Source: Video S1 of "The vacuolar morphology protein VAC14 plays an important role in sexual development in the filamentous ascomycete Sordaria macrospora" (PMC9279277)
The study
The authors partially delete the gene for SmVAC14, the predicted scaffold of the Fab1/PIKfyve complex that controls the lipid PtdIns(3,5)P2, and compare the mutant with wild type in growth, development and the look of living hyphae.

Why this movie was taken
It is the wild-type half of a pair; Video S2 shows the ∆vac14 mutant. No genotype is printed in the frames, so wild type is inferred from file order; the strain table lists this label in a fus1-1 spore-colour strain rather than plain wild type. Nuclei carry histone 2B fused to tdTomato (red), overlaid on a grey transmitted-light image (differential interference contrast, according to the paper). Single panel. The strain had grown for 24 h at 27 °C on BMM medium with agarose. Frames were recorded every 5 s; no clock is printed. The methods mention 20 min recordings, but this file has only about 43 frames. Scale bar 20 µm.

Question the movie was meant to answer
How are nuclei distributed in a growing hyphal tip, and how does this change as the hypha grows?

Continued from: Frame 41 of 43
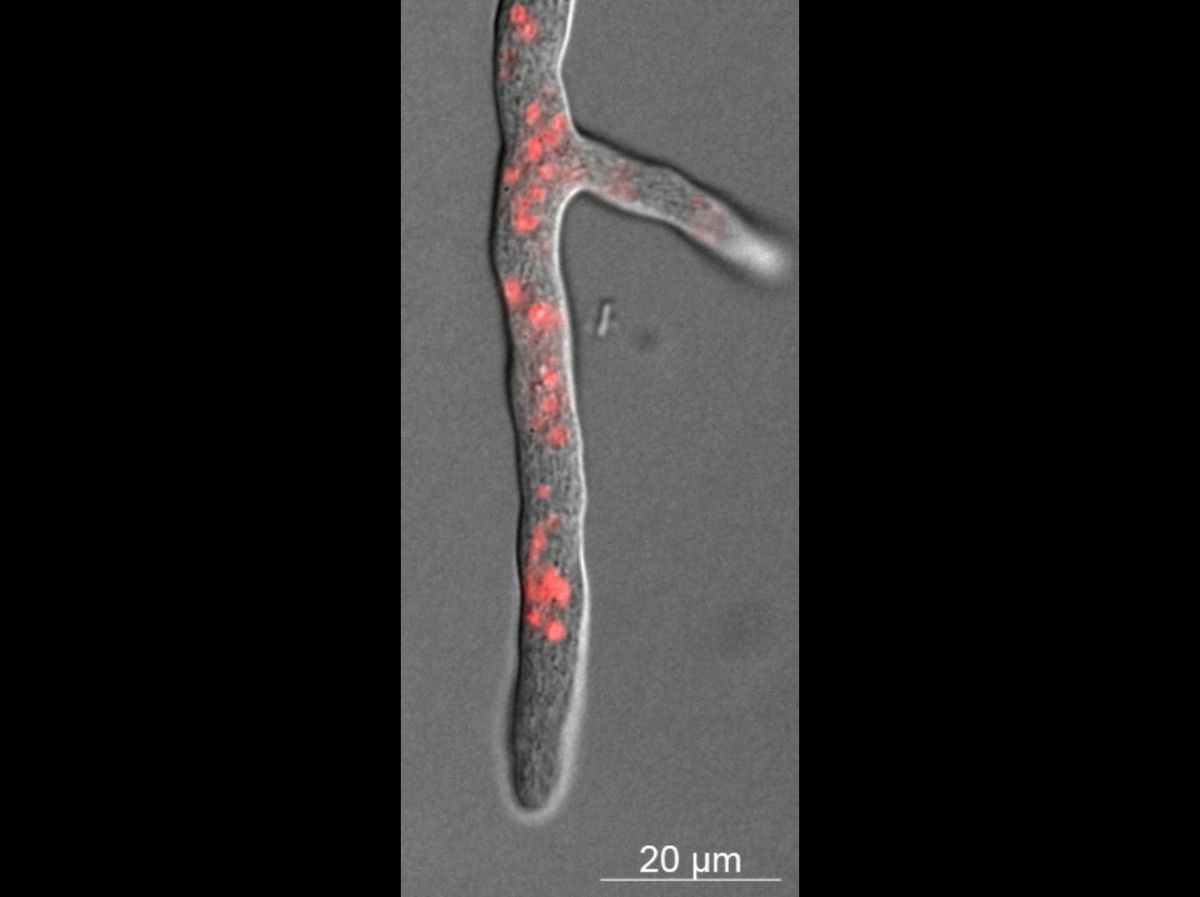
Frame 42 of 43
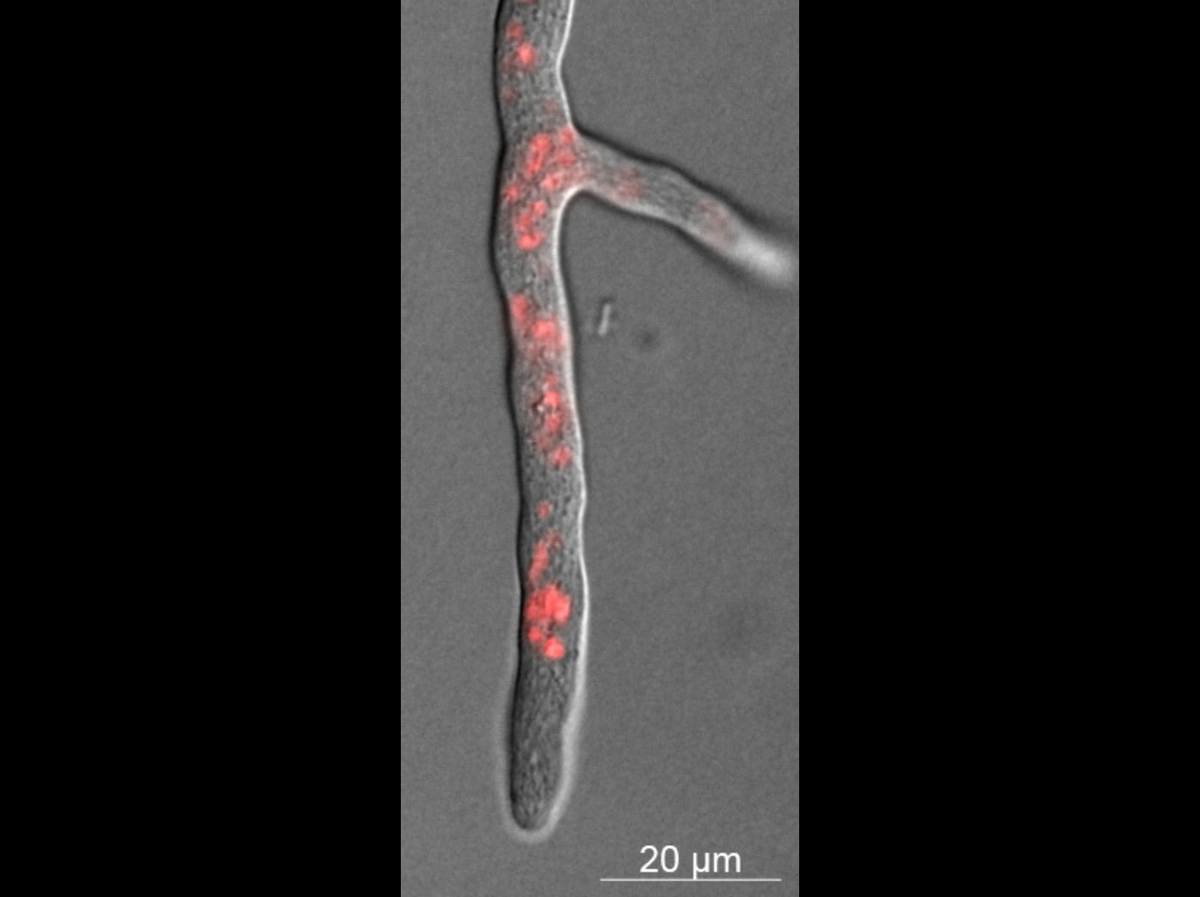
The main hypha again moves its contents forward almost as a body. The apex gains a little over 2 µm in 5 s, and the front H2B-tdTomato nuclei, the overlapping mass, the drawn-out nucleus and the small one behind it each advance about 2 µm. Order and spacing survive a second interval, and the nucleus-free zone stays near 19 to 20 µm, supporting shared forward flow. The drawn-out nucleus stays stretched without falling back, so any wall drag or motor pull on it does not slow it detectably.

At the fork, nuclei leaving the bunch keep about 0.4 µm/s, while those upstream arrive at roughly 0.5 µm/s, less than before. Newcomers still crowd at the branch mouth, and one along the branch-side wall moves about 2 µm toward the opening, a candidate for entry. Overlap makes individual identities there uncertain.

The dim branch patch and leading branch nuclei move outward by about 1 µm, roughly in step with their blurred tip.

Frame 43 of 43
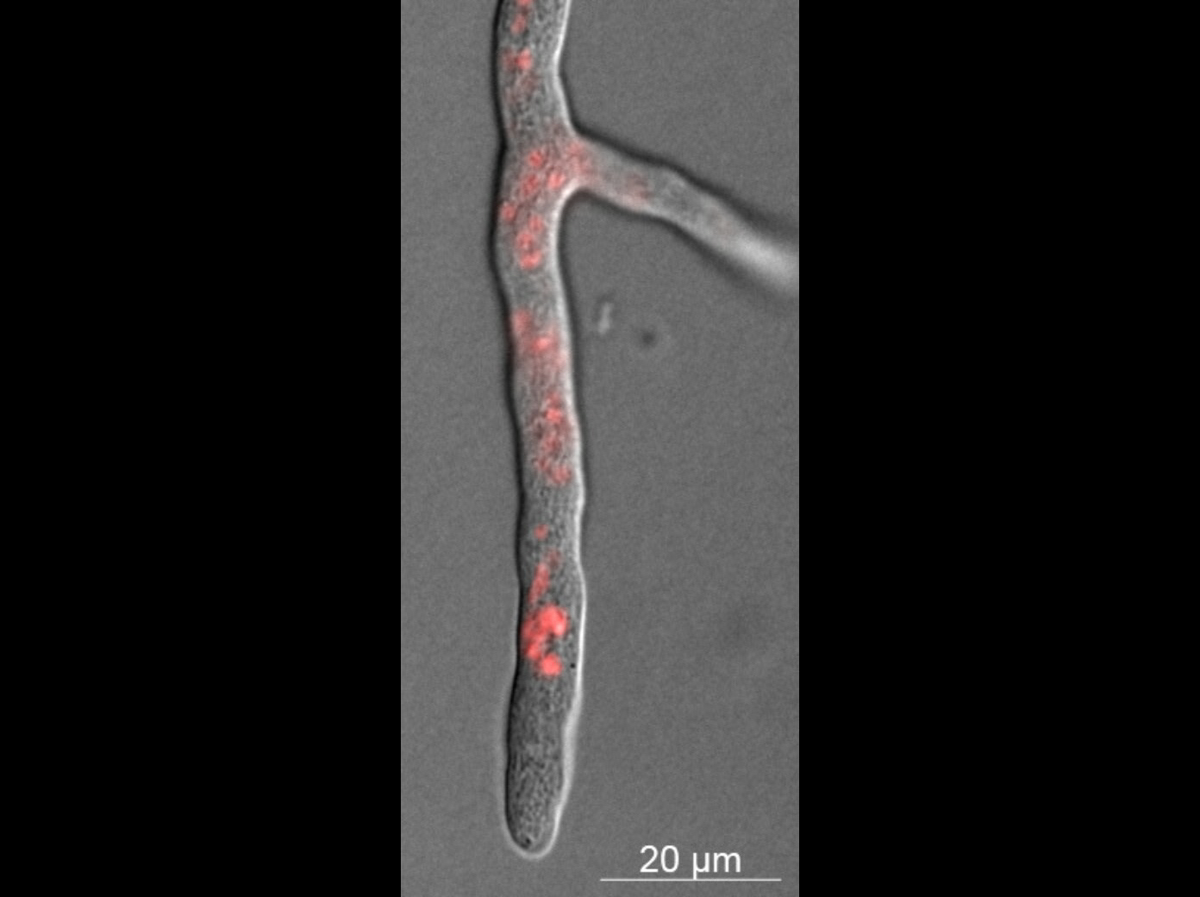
The hypha ends the recording still carrying its nuclei in formation. Its apex gains about 2 µm in 5 s, and the front H2B-tdTomato nuclei, the drawn-out nucleus and the bodies farther back gain roughly 2 µm too. The small nucleus covers about 2.5 µm, so it again closes up slightly. The nucleus-free zone stays near 20 µm. The overlapping mass opens into an arc, which fits adjacent nuclei rearranging as they travel.

At the branch mouth, H2B-tdTomato signal now lies within the opening, strengthening the case that the candidate I noted is entering, although it is dim. The older patch moves outward by a little over 1 µm. The blurred branch tip reaches the field edge, so its spacing can no longer be measured.

Over about 190 s the main tip grew some 95 µm, near 0.5 µm/s, while its nuclear front trailed by 16 to 20 µm. Shared flow probably supplies most of this transport; what excludes nuclei from the apex remains unresolved.

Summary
A *Sordaria* hypha grows at its tip and carries many nuclei forward in shared cytoplasm, probably mainly by flow toward the expanding apex. The tip enters at about 20 s and grows some 95 µm by 210 s, near 0.5 µm/s. The first H2B-tdTomato nuclei follow within 60 s, roughly 17 µm behind the apex, in loose groups separated by gaps. Kinks in the flanks stay fixed, showing that the wall sets behind the dome.

One patch then yields again: from about 95 s a branch swells, by 125 s it is a true tip, and near 135 s it peaks at 0.34 µm/s. It then runs at about 0.25 µm/s in projection, a lower bound because it seems to leave the focal plane. The main tip keeps within about 10% of its pace (0.50 µm/s before, 0.53 as the branch emerges, 0.47 later). Faint nuclei enter the branch from about 125 s and follow its tip. At the fork, nuclei slow, bunch and resume, as dividing flow would produce. Flow is not the whole story: near 190 s one front nucleus overtakes another, and a small nucleus seems to run up the branch wall at about 0.7 µm/s, which suggests motor transport.

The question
The movie answers this partly. Nuclei are absent from the apical 16 to 20 µm, although organelles fill it, and behind this lies a crowded, uneven train (frames 13, 23, 32, 39, 43). In *Neurospora* the nearest nuclei lie about 12 µm back (PMC5133687). As the hypha grows, the front keeps pace with the tip, and the zone lengthens slightly: 16 to 17 µm at frames 13 to 21, about 17.5 at frames 22 to 33, and a steady 19.5 from frame 37. After branching, a gap opens behind the front, nuclei crowd at the fork, and some enter the branch (frames 26 to 43).

The mechanism is not shown. This is one hypha over 210 s with shifting focus. The source describes it as wild type, and it lacks the huge vacuoles that fill the older tube in the companion ∆vac14 movie, but VAC14's role needs more than one hypha of each.

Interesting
1. The branch arises on the convex side of a bend, about 18 µm behind the apex, where a nucleus turns in early. Curvature, or a nearby nucleus, could favour a new polarity site. The position is certain, the cause speculative. Test: image polarity and nuclear markers across many bends, and bend hyphae in microchannels.

2. The branch, about two-thirds as wide and slower, holds a nucleus-free zone near 6 µm, lengthening to roughly 8 µm late, against 16 to 20 µm in the main tip. Zone length may depend on tube width or branch age. Growth rate alone looks unlikely: the ∆vac14 tip in the companion movie grows at only about 0.19 µm/s yet keeps 13 to 18 µm clear. I am fairly sure of the difference, despite dim branch nuclei. Test: measure many tips, then depolymerise microtubules or inhibit dynein while tracking flow with inert particles.

3. A refractile granule sits 1 to 2 µm behind the main dome in nearly every frame from 7 to 27, and one is there again in frame 43. It advances with the apex, so something holds it there. Woronin bodies in *Sordaria* are usually dispersed along the cell cortex (PMC2690989), which makes that identity doubtful; whether it is one granule throughout is also uncertain. Test: tag the Woronin body protein HEX1 and image faster.

